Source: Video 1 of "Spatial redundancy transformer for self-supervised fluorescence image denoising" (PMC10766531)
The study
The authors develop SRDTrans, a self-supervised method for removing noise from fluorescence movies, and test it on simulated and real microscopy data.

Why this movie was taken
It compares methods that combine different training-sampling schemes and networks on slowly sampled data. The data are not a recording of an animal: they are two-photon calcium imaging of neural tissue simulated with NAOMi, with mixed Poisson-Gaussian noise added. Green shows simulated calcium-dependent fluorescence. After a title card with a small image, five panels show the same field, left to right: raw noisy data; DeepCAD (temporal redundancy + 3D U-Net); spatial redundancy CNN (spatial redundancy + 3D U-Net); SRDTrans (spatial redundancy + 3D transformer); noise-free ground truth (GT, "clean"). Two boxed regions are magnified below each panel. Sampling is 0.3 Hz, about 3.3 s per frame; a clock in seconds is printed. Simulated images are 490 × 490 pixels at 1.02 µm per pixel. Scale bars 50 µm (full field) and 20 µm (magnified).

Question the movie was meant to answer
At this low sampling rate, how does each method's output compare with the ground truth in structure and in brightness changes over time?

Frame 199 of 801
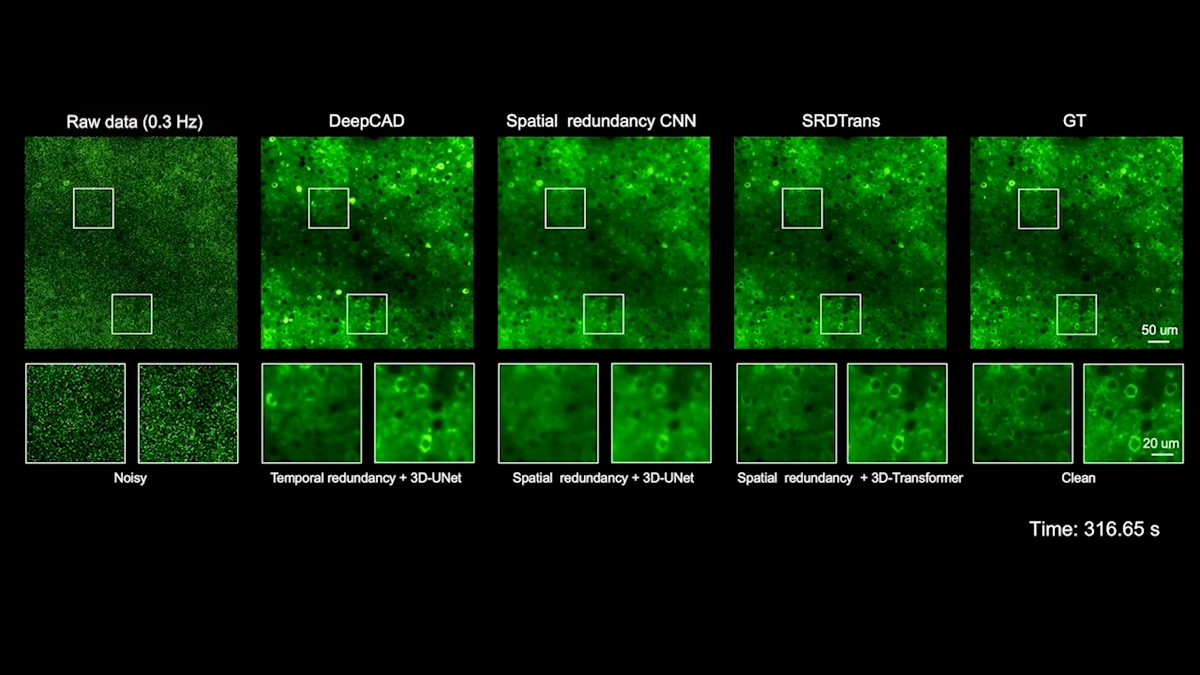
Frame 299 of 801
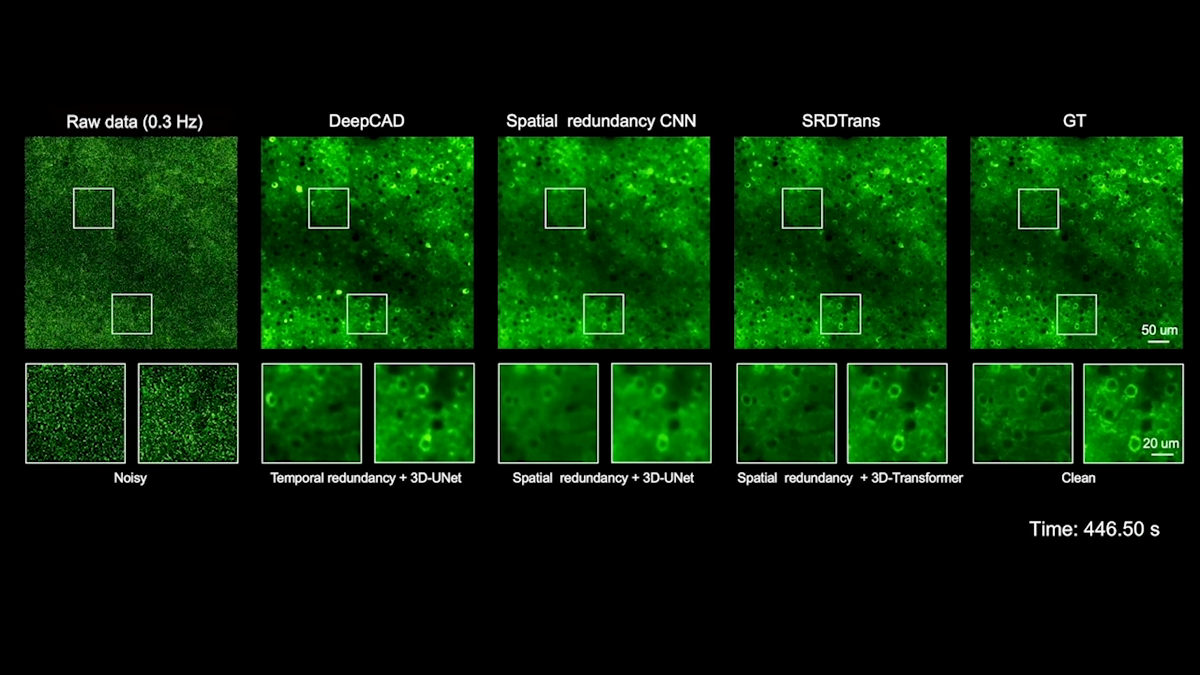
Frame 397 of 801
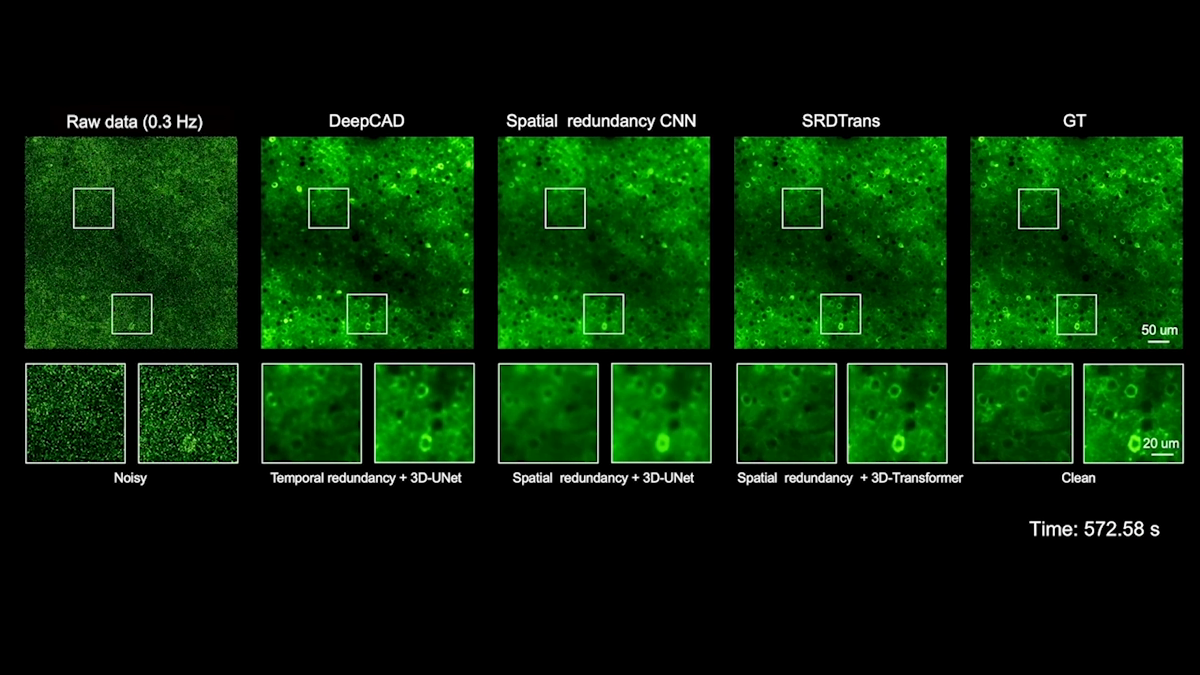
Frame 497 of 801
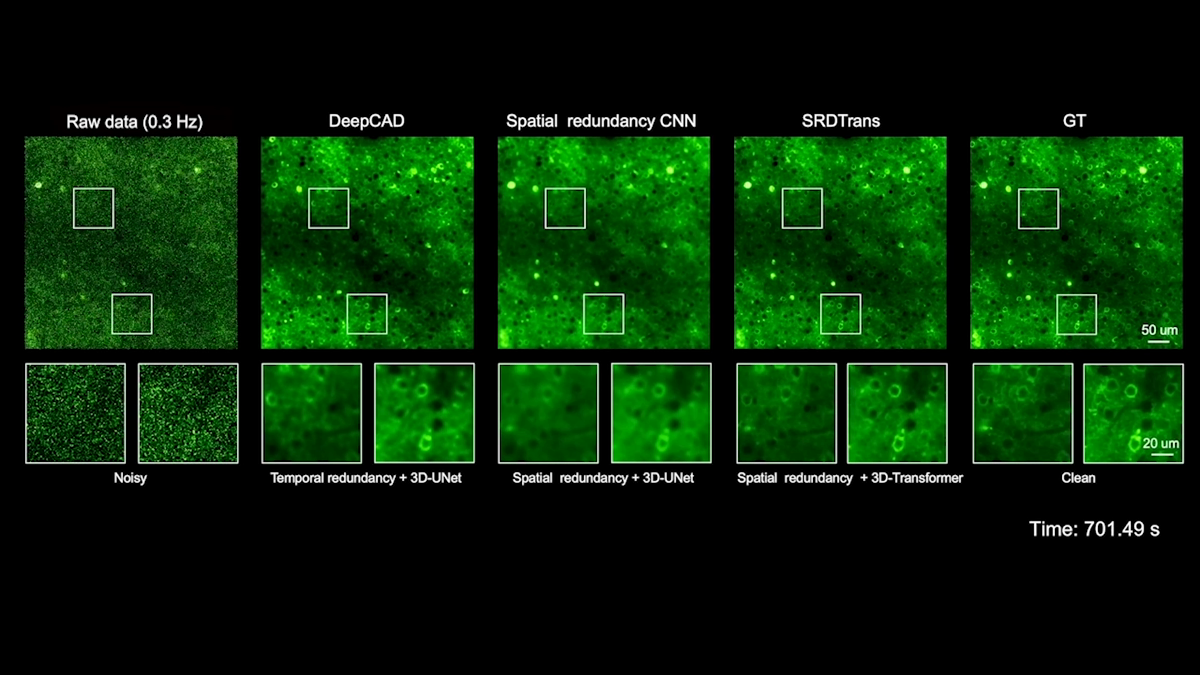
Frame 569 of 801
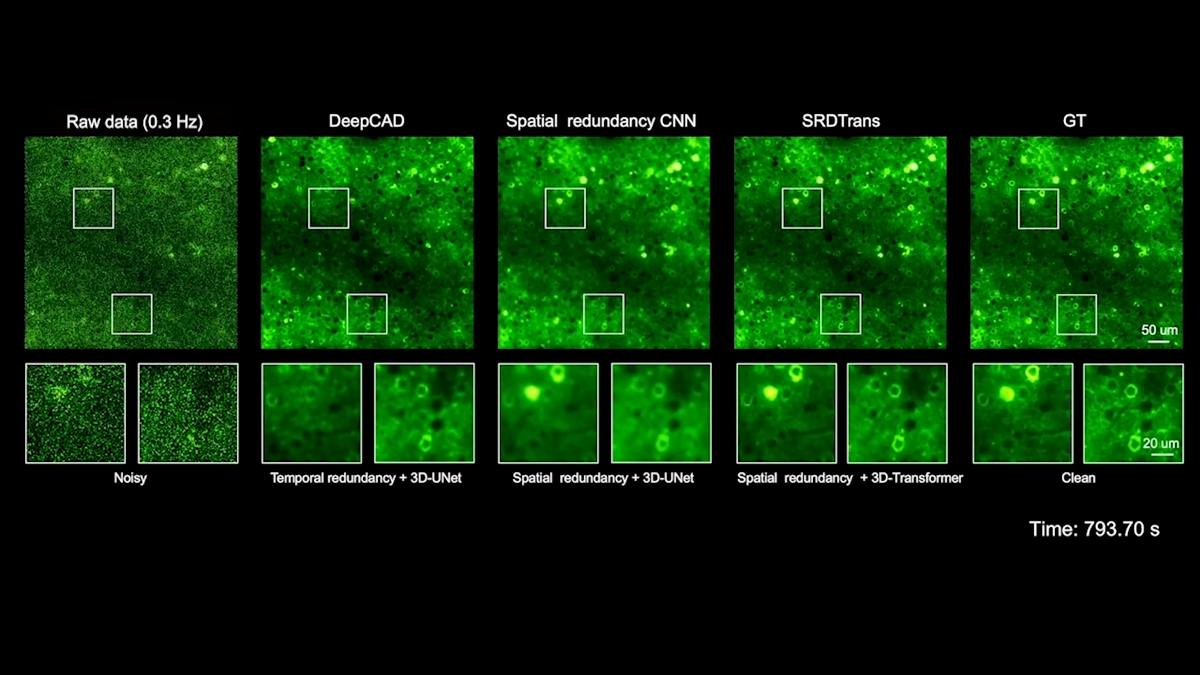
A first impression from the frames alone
Apparent recurring assembly: the left-edge soma repeatedly lights with the same distant small bodies. Seen: in the sampled sheets the left-edge soma is bright in frames 196, 465, 497, 532, 635, 711 and 801. The small body above the lower box is lit in 196, 465, 497, 532 and 635. One or both members of the left-lower pair are lit in 196, 465, 497, 635, 711 and 801. The same three places therefore return together, spread over roughly 300 um, often when the rest of the field is fairly quiet, so a global burst does not explain it. The notes treat these cells separately. Membership is partial: frame 711 seems to lack the body above the box, and 532 seems to lack the pair. Established: NAOMi is described as including correlated bursting, so co-firing sets are possible by design. Inference: a strongly coupled subnetwork with probabilistic recruitment, or processes of one neuron crossing the plane at several places. Frames are sparsely sampled and were read by eye after the fact, so selection could inflate the pattern.

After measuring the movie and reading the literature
Simulated distant cells repeatedly light up together
In a computer-simulated brain movie, one cell and three small bright bodies up to 0.3 mm away really do light up together again and again, most likely because the simulator builds linked groups of bursting neurons into its data.

Not testable: which simulated neuron each body belongs to, and whether they are connected, because no simulator labels are supplied. The movie is simulated, so any assembly in it was put there by software.

The co-lighting is real. After collapsing repeated video frames to 218 distinct samples, I traced sources in the noise-free panel. In 29 large events of the left-edge soma, the body above the lower box (A, 306 um away) is on in 28, the pair members in 23 and 17, all four in 15. With population activity removed, the six pairwise correlations are 0.58-0.87, and none of 216 time shifts reaches the real value for any pair. Single pairs of sparse sources can align by chance, so a family-wise pair test supports only soma-A. I therefore ran a group test: in 1000 shifts of 129 sources, no foursome anywhere was as tightly linked. Other activity is ordinary at these moments, neither a burst nor unusually quiet. The reader's frames hold, but members called absent are dim, and 'pair-only' flashes come from another overlapping body.

Are they one neuron? For A, one shared trace does not fit: brightness order reverses in 54 of 138 event comparisons with the soma and 76 of 172 with P1, whereas the soma's halves correlate 0.99. For P1 the evidence is weaker: only 15 of 158 reversals, and it is never on without the soma. I also withdraw the argument from solitary flashes: at the three examples the partner rises one sample later, which suggests staggered onset and a source of amplitude differences. I put coupled separate neurons at about 70%, and a part of the soma's own neuron among the bodies at about 20%. Probabilistic and graded recruitment cannot be told apart.

The mechanism is ordinary. FARCI (opened) describes NAOMi activity as correlated bursting from a Hawkes model on a small-world network and recovers connections by partial correlation. The NAOMi paper itself could not be opened. In the source paper, the simulation text, Figs 1 and 4 and Supplementary Figs 14 and 16-18 do not discuss groups of cells. The one comparable movie, a different-looking 30 Hz field, gave no clear repeat (0 of 1), with few events and poor power.

By-product, one group only: correlations survive in raw, CNN and SRDTrans panels but are distorted by DeepCAD (A-P1 0.75 in truth, 0.17), in line with Supplementary Fig. 18. The finding is real but most likely a designed property of the simulator, not biology.

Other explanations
1. Parts of one neuron with one shared trace. For A: contradicted by 54/138 and 76/172 reversed event pairs and by A rising while S is dark. For P1: not excluded (15/158 reversals; P1 never on without S). P2u was not given the reversal test. About 20% that at least one small body belongs to S's neuron; under 5% that all do. Separately simulated dendritic and somatic dynamics would be harder to exclude.
2. Global burst: survives removing the mean and first burst; ordinary activity elsewhere. About 1%.
3. Selection by eye or chance alignment of quasi-rhythmic sources: every distinct sample used; pairwise 0 of 216 shifts for 6 of 6 pairs; 0 of 1000 for a tight foursome anywhere among 129 sources. For it: single pairs of sparse sources do reach high values by chance. About 2%.
4. Denoiser, video or display artefact: present in raw and noise-free panels, repeats collapsed, saturation <0.5% of pixels. About 1%.
5. Probabilistic versus graded or staggered recruitment: cannot be separated at this sampling.

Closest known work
PMC8699247 (FARCI, opened in passages): nearest. NAOMi connectome generated by a Hawkes model on a Watts-Strogatz small-world network, activity as correlated bursting; recovers connections by partial correlation. Same: simulator, and partial correlation exposing built-in coupling. Differs: other volumes and frame rate, known connectome. Left as new: only that one such group is visible by eye in this movie, and its distortion by DeepCAD.
The NAOMi paper (Song et al. 2021, J. Neurosci. Methods 358:109173, cited in the supplement) was not found in the searches, so not opened.
PMC10766531 (source, read in passages): same data family, no co-activity analysis found.
PMC10752959 (review of neuronal ensembles): seen in search only, not opened.

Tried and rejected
One shared trace for A (rejected) and for P1 (not excluded). Global burst (first sample dropped, mean removed). Frame duplication (collapsed to 218 samples). P2-alone flashes as partial membership: a second overlapping body. Truly solitary A or S events as proof of separateness: withdrawn, partners rise one sample later. Distance dependence: none seen, far pairs with r>0.4 are 0.7-1.4% in all bins. Repeat in Video 3: no clear compact-body group. Video 5: rotating rendering.

